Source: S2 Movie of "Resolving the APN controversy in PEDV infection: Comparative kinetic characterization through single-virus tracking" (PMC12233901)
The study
The authors track single, dye-labelled pig coronaviruses in living pig intestinal epithelial cells (IPECs) to compare how they use the cell-surface protein porcine aminopeptidase N (pAPN) during entry. TGEV, whose known receptor is pAPN, is a comparison virus for PEDV.

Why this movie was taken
It looks at TGEV together with pAPN and a marker of one of two endocytic routes. Red: TGEV, membrane labelled with the dye DiD. Green: pAPN. White: clathrin (Cla) in panel A, caveolin-1 (Cav1) in panel B. pAPN, Cla and Cav1 are expressed as fluorescent fusion proteins from plasmids; which tag was used for which is not stated for this movie. Virus was adsorbed at 4 °C for 30 min, unbound virus washed off, then cells were imaged by confocal microscopy at 37 °C. A and B are separate cropped recordings, each with its own clock: A 0 to 171 s, B 0 to 160 s. The frame interval is not stated. White arrows at the start point to a virus particle in each panel. No scale bar is visible in the frames supplied.

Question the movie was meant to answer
How does a single TGEV particle move over time, and where are pAPN and clathrin or caveolin-1 relative to it?

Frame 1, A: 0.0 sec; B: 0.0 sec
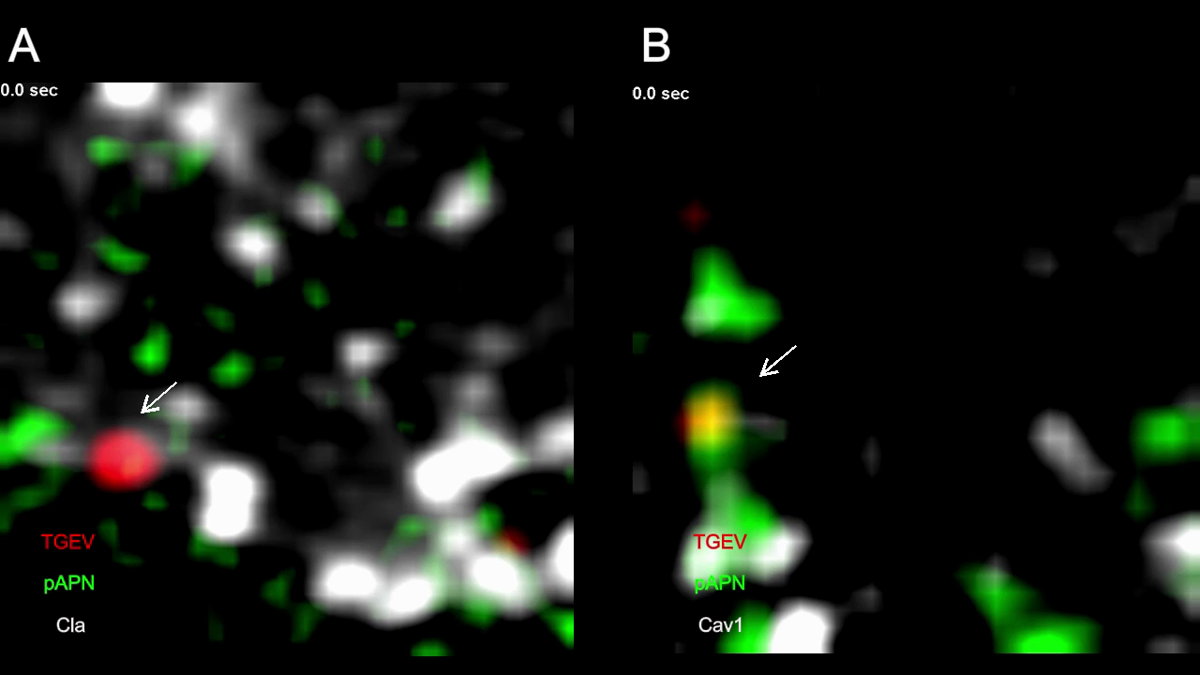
TGEV, an enveloped coronavirus roughly 100 nm across, enters gut epithelial cells by binding its spike to pAPN, a peptidase anchored in the plasma membrane. Bound virus can then be taken up where clathrin coats bend the membrane into pits, or through caveolae, small invaginations built with caveolin-1. In both routes dynamin typically cuts the vesicle free, and motors carry it inward. Adsorption at 4 °C allows binding but stalls endocytosis, so warming to 37 °C releases a roughly synchronised cohort. The movie asks whether pAPN and either coat protein stay with one virion as it moves.

At the start of each clock, the two virions are in different surroundings. In the clathrin recording, the DiD-labelled particle has only a trace of pAPN signal at one edge and sits in weak clathrin signal, beside but not on a bright clathrin structure; it has probably not been captured by a strong coat. In the caveolin recording, pAPN overlaps most of the virion, consistent with receptor engagement, while strong Cav1 lies mainly in a neighbouring pAPN-rich cluster. Overlap at confocal resolution means proximity within a few hundred nanometres, not proven binding, and one frame cannot show whether either particle is still outside the cell.

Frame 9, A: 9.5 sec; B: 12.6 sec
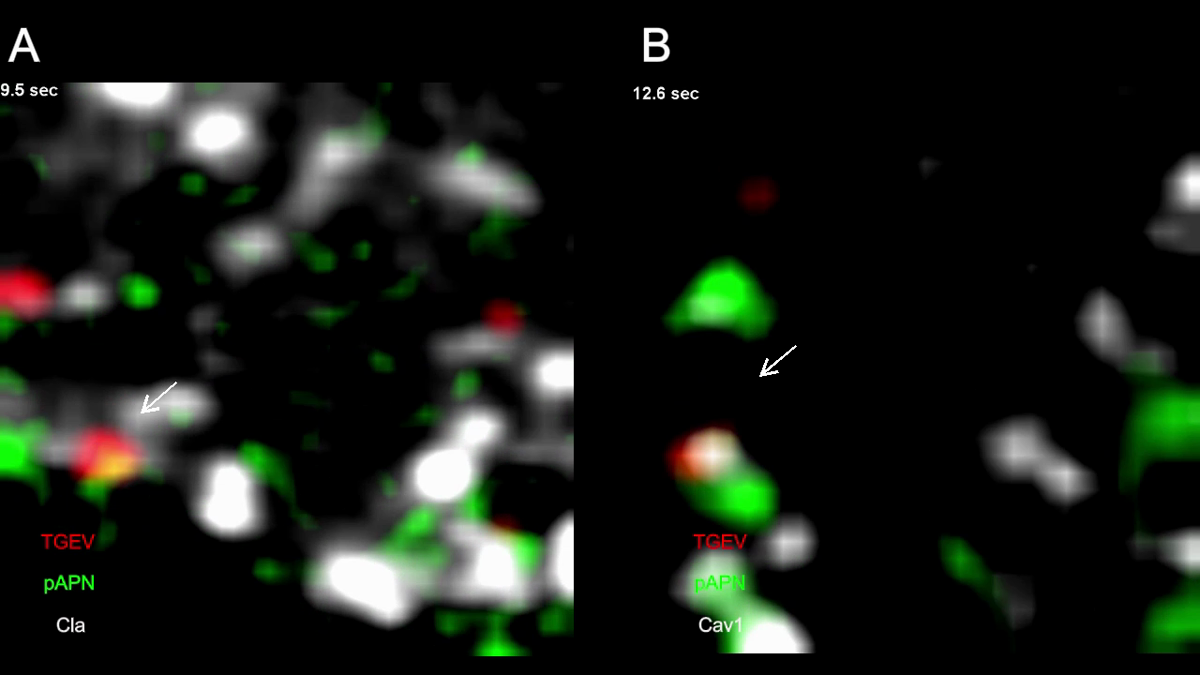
In the caveolin recording, the TGEV virion comes together with Cav1 while staying close to pAPN. Part of it overlaps both proteins by 4.2 s, and by 12.6 s it has shifted about one spot-width toward the pAPN-rich cluster, with strong Cav1 over much of it. The receptor-bound particle has probably drifted in the membrane to a caveolin-rich site, though a passing Cav1 vesicle could look the same. Its DiD signal falls to about half at 8.4 s, where pAPN and Cav1 both lie over it, and then partly recovers, so masking or a small change of focus is more likely than a change in the virus.

In the clathrin recording, the virion barely moves, as if tethered. pAPN overlaps its centre at 3.2 s, retreats to an edge at 6.3 s and overlaps again at 9.5 s, which fits receptors jostling around a bound particle. Clathrin beside it stays weak, and no coat builds on it. Pits in other cells last about a minute (62 ± 16 s, PMC2731173), so this is early. Neither recording shows internalisation yet.

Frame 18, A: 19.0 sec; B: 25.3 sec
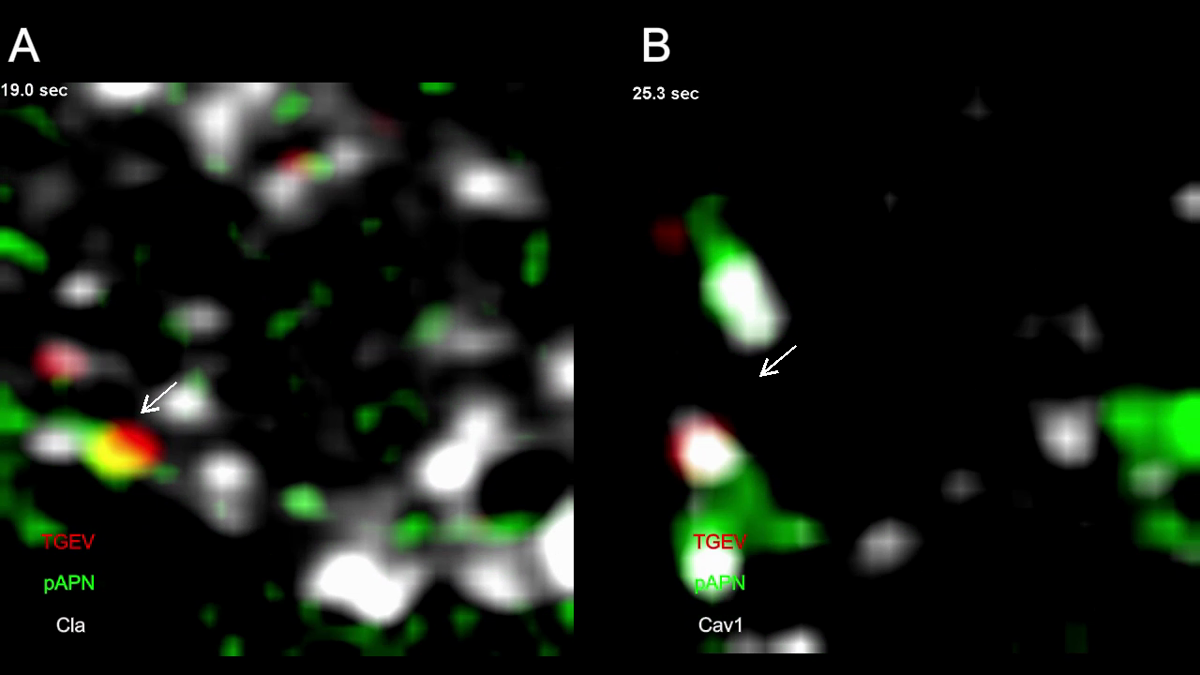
In the caveolin recording, pAPN stays with the TGEV virion while Cav1 comes and goes, so receptor contact looks more durable than contact with this route's marker. Cav1 over the virion weakens at 16.8 s and is nearly gone at 21.1 s, when pAPN covers the whole particle. By 25.3 s strong Cav1 overlaps it again, masking pAPN beneath. Caveolae in other cells are relatively stable (PMC4921483), so a Cav1-bearing structure probably moved past, or in and out of focus; the neighbouring pAPN cluster brightens in Cav1 at the same time. This weakens my earlier idea that the virion had settled at a caveolin-rich site.

In the clathrin recording, pAPN largely leaves the nearly stationary virion, then covers most of it at 19.0 s, alongside a clathrin spot. No strong coat covers it. A second virion moves steadily toward it and picks up weak clathrin overlap, possibly an early capture. A third, fainter virion behaves quite differently: it steps back at 12.7 s, then covers more than two spot-widths in each of the next two intervals and reaches a clathrin-rich area at the far edge by 19.0 s. If these spots are one particle, it moves fast enough to suggest motor transport of a carrier. Internalisation of the marked virion is not yet evident.

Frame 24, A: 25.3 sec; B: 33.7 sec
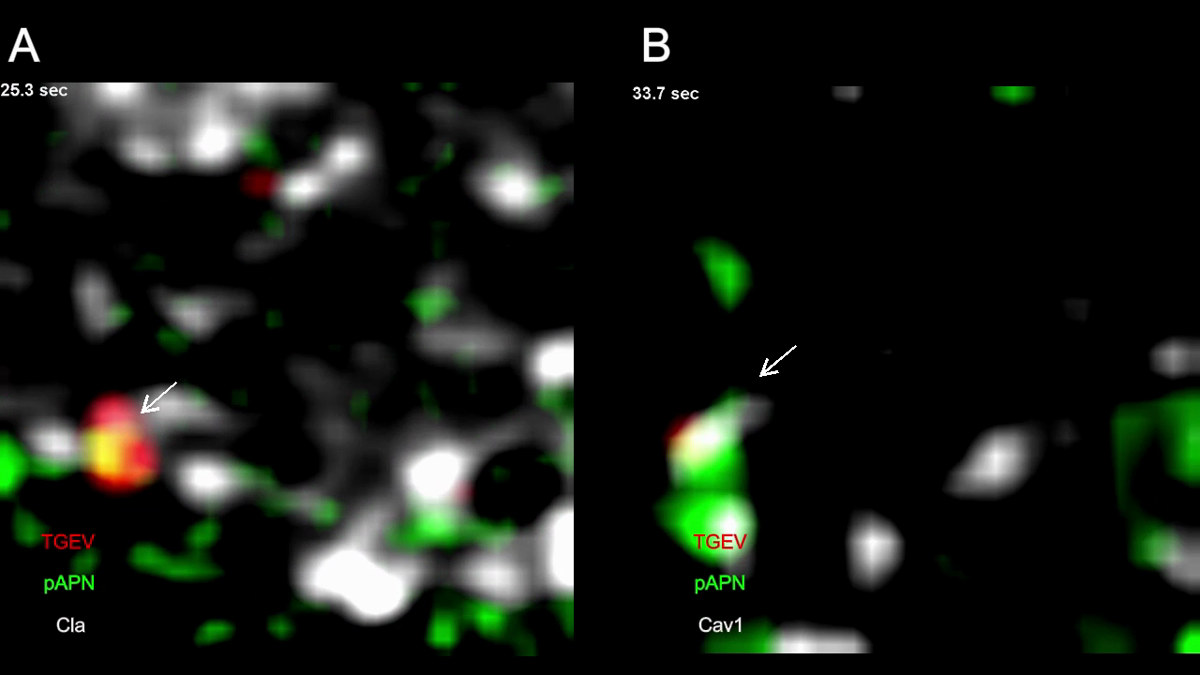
In the clathrin recording, the second TGEV virion reaches the marked one. It creeps toward it until 22.2 s, then covers the remaining gap by 25.3 s, leaving its old position empty and a two-lobed DiD spot beside the tether site. The upper lobe has weak clathrin overlap, as the arriving virion did, while pAPN stays on the lower one. The arrival probably travelled laterally, on the membrane or in a small carrier; two particles this close cannot be told from a shared pit or vesicle. Clathrin flanks them without a strong coat forming. A third virion overlaps clathrin at 22.2 s and is beside it 3 s later, so brief overlap need not mean capture.

In the caveolin recording, Cav1 leaves the virion again by 29.5 s and returns by 33.7 s, while pAPN remains in contact. The adjoining pAPN cluster loses and regains Cav1 in step, favouring axial or local movement over repeated coat assembly. Uptake is still not demonstrated.

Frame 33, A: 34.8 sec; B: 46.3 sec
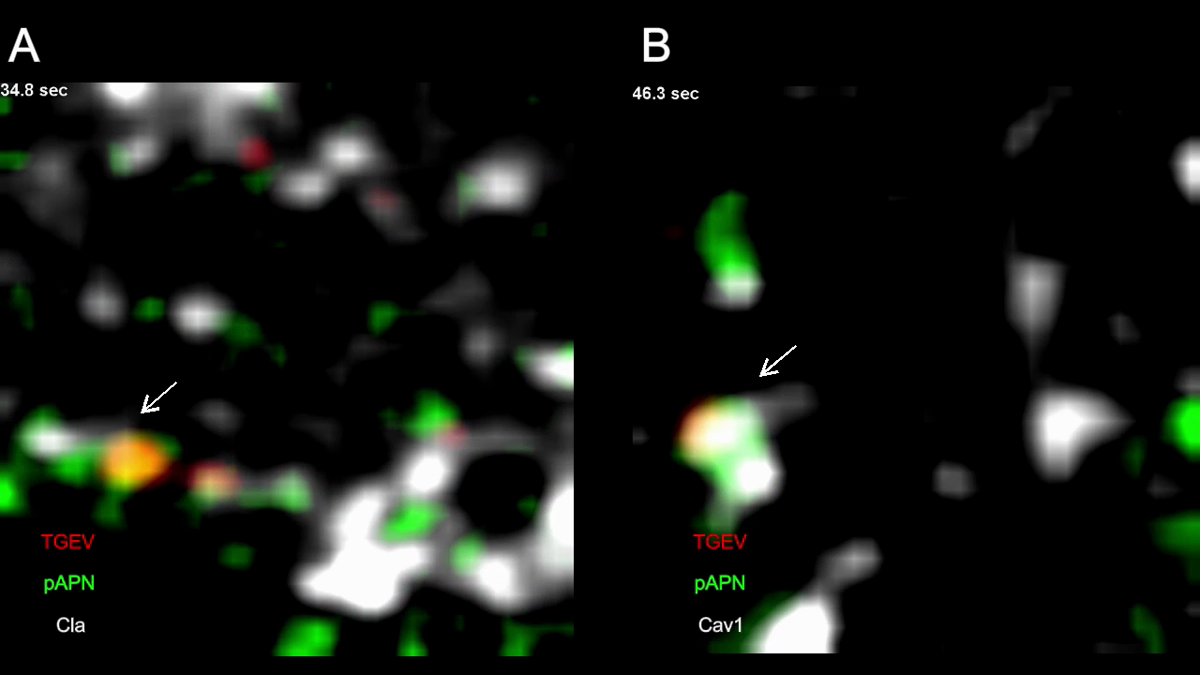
In the clathrin recording, the two TGEV virions meet and then part, so their earlier contact did not commit them to one vesicle. The partner with clathrin overlap shifts from above the marked virion to its far side by 28.5 s, draws out as a connected lobe at 31.7 s, and is almost separate at 34.8 s, where a clathrin spot lay before. The arriving particle has probably slid past, though an exchange of identities while they overlapped cannot be excluded. It keeps clathrin close, possibly in a moving carrier or at a new pit. The marked virion hardly moves, and pAPN now covers most of it without a strong coat.

In the caveolin recording, pAPN stays with the virion, while Cav1 weakens and then strongly overlaps it again by 46.3 s. The neighbouring Cav1 cluster drifts steadily closer, but brightens at 37.9 s as Cav1 on the virion fades. My note that they change in step was too strong; focus alone explains this less well. Uptake remains unproven.

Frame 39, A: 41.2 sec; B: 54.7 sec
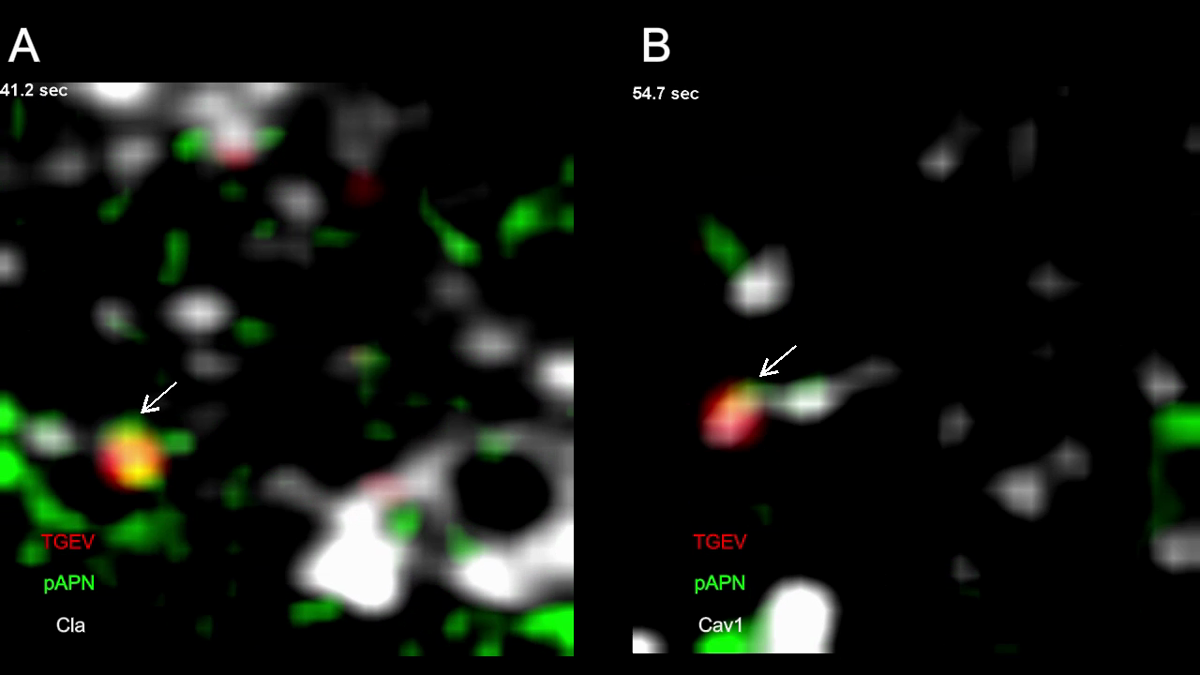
In the clathrin recording, the two TGEV virions now behave differently: the partner leaves while the marked one stays put. The partner covers more than a spot-width in each of two similar steps, along a nearly straight path, and by 41.2 s lies at the edge of the large clathrin-rich structure, with clathrin overlapping it. Another virion moves the opposite way, out of that structure. It lies at its edge at 34.8 s, is clear of clathrin by 38.0 s and is only faint at 41.2 s, farther along the same line. Inward and outward runs at the same time suggest motor transport in carriers along tracks, though surface movement is possible and linking faint spots between frames is uncertain. Clathrin at this hub could be on endosomes or at the membrane. The marked virion keeps fluctuating pAPN contact without a strong coat.

In the caveolin recording, the virion separates from the pAPN and Cav1 cluster by 50.5 s, keeping only weak Cav1 and almost no pAPN. That corrects my view that its receptor contact is continuous. By 54.7 s pAPN overlaps one side again, where an elongated pAPN and Cav1 structure touches it, perhaps the same cluster relocated. These contacts look reversible; uptake remains unproven.

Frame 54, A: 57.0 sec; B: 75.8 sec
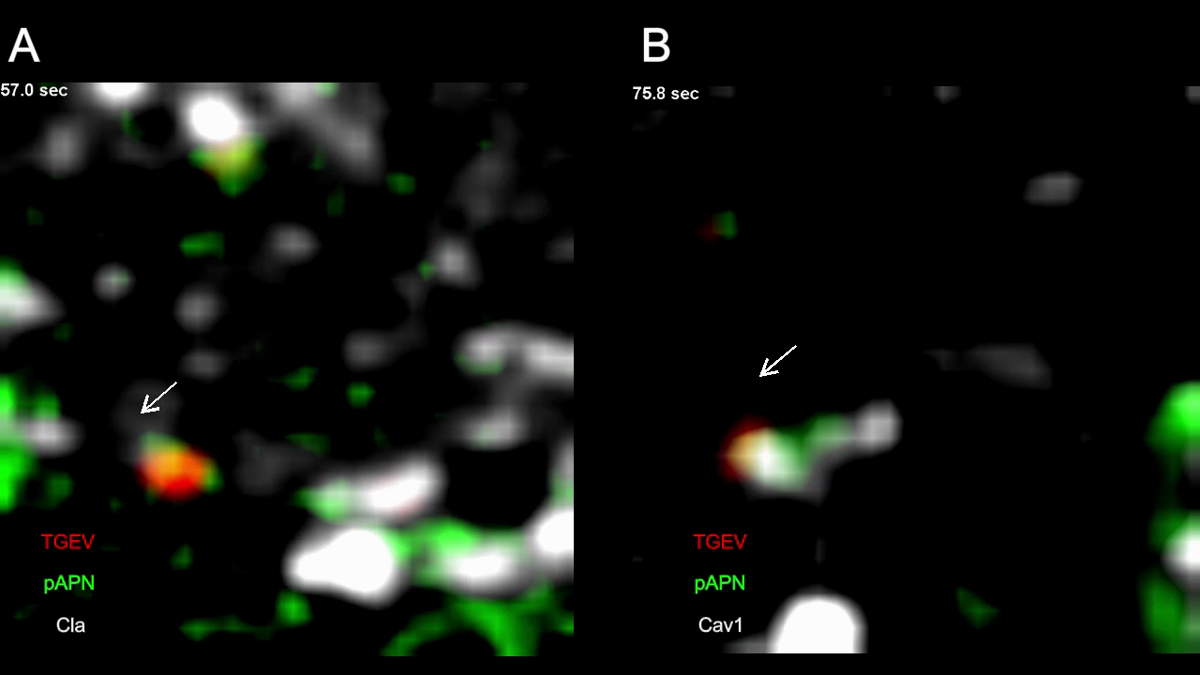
In the caveolin recording, Cav1 now stays with the TGEV virion at every time point while pAPN contact rises and falls. That weakens my earlier view that receptor contact outlasts contact with Cav1. At 58.9 s the elongated pAPN and Cav1 structure has pulled away, yet Cav1 remains on the virion; pAPN returns by 63.1 s, fades by 71.6 s, then overlaps one side at 75.8 s as an elongated double-labelled structure touches it. The virion has shifted less than one spot-width, while Cav1-rich bodies move around it. It may sit in a small Cav1-bearing domain or carrier meeting mobile vesicles, but this does not prove uptake.

In the clathrin recording, the marked virion loosens from its tether, drifting just under a spot-width away from a stationary clathrin neighbour with pAPN still overlapping. No strong coat travels with it, so slow receptor-linked movement in the membrane is plausible. The partner's run stalls at the clathrin-rich structure, where its DiD signal becomes barely detectable. The virion that left that structure continues outward along the same line until 47.5 s, free of clathrin and touching pAPN at the end, and is then lost from view. The clathrin-rich area therefore both receives virions and lets them go.

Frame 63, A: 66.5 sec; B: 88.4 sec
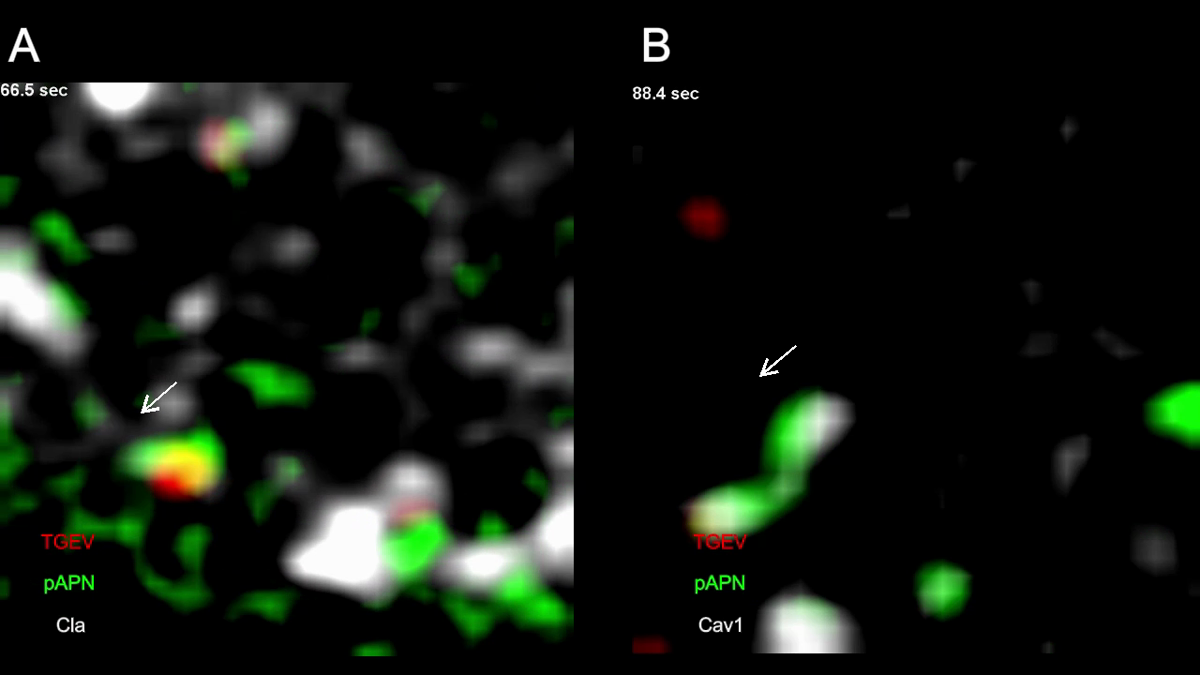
The TGEV virion in the caveolin recording now moves with Cav1 instead of merely meeting it. It travels about one and a half spot-widths between 75.8 and 84.2 s, with strong Cav1 overlapping it, then nearly stops. It sits at one tip of the elongated pAPN and Cav1 structure, whose far end stays roughly in place while the virion moves, so the structure lengthens; a thin pAPN bridge spans it at 84.2 s and continuous pAPN by 88.4 s. This fits a membrane tubule drawn out by a motor, or two linked vesicles separating, and is the best evidence so far for a shared carrier, though not proof of uptake. A second virion loses its adjacent pAPN without acquiring Cav1.

In the clathrin recording, the marked virion barely moves, while pAPN recedes and then covers most of it by 66.5 s, still without a strong coat. A DiD spot, probably the partner, becomes clearer among the large clathrin bodies and stays there with pAPN, suggesting retention in a clathrin-rich region.

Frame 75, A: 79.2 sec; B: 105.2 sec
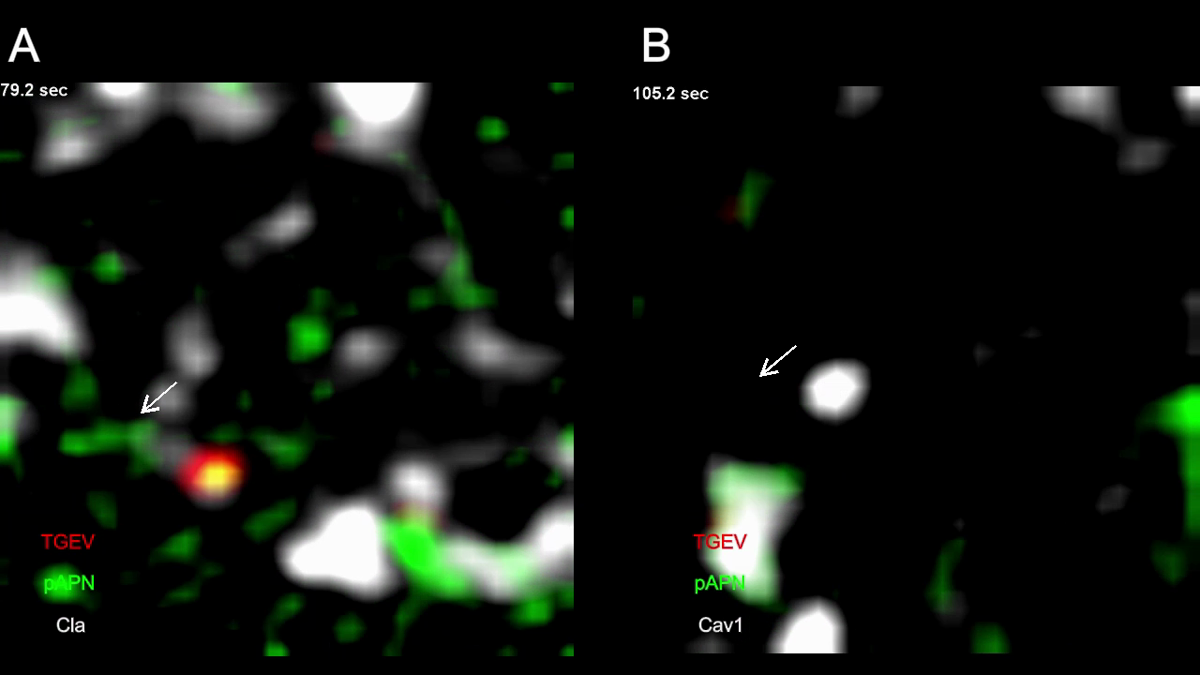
In the caveolin recording, the elongated carrier appears to divide, and TGEV stays with the part containing most of the pAPN. The structure thins by 96.8 s; at 101.0 s a round Cav1 spot with little pAPN stands apart near its former far end. This resembles membrane fission, though two touching vesicles separating would look similar. A large Cav1 body connects with the virion's side at 96.8 to 101.0 s, and by 105.2 s a broad pAPN and Cav1 structure surrounds the nearly stationary virion. Membrane delivery or fusion is possible, but so is close packing. DiD is now barely visible, perhaps masked by the stronger signals, so uncoating cannot be inferred. The second virion gains pAPN at 96.8 s and keeps it to 105.2 s, still without Cav1.

In the clathrin recording, the marked virion drifts about half a spot-width. pAPN leaves it by 76.0 s and returns at 79.2 s, while neighbouring clathrin stays weak. The probable partner remains within the clathrin-rich region. Uptake is still unproven.

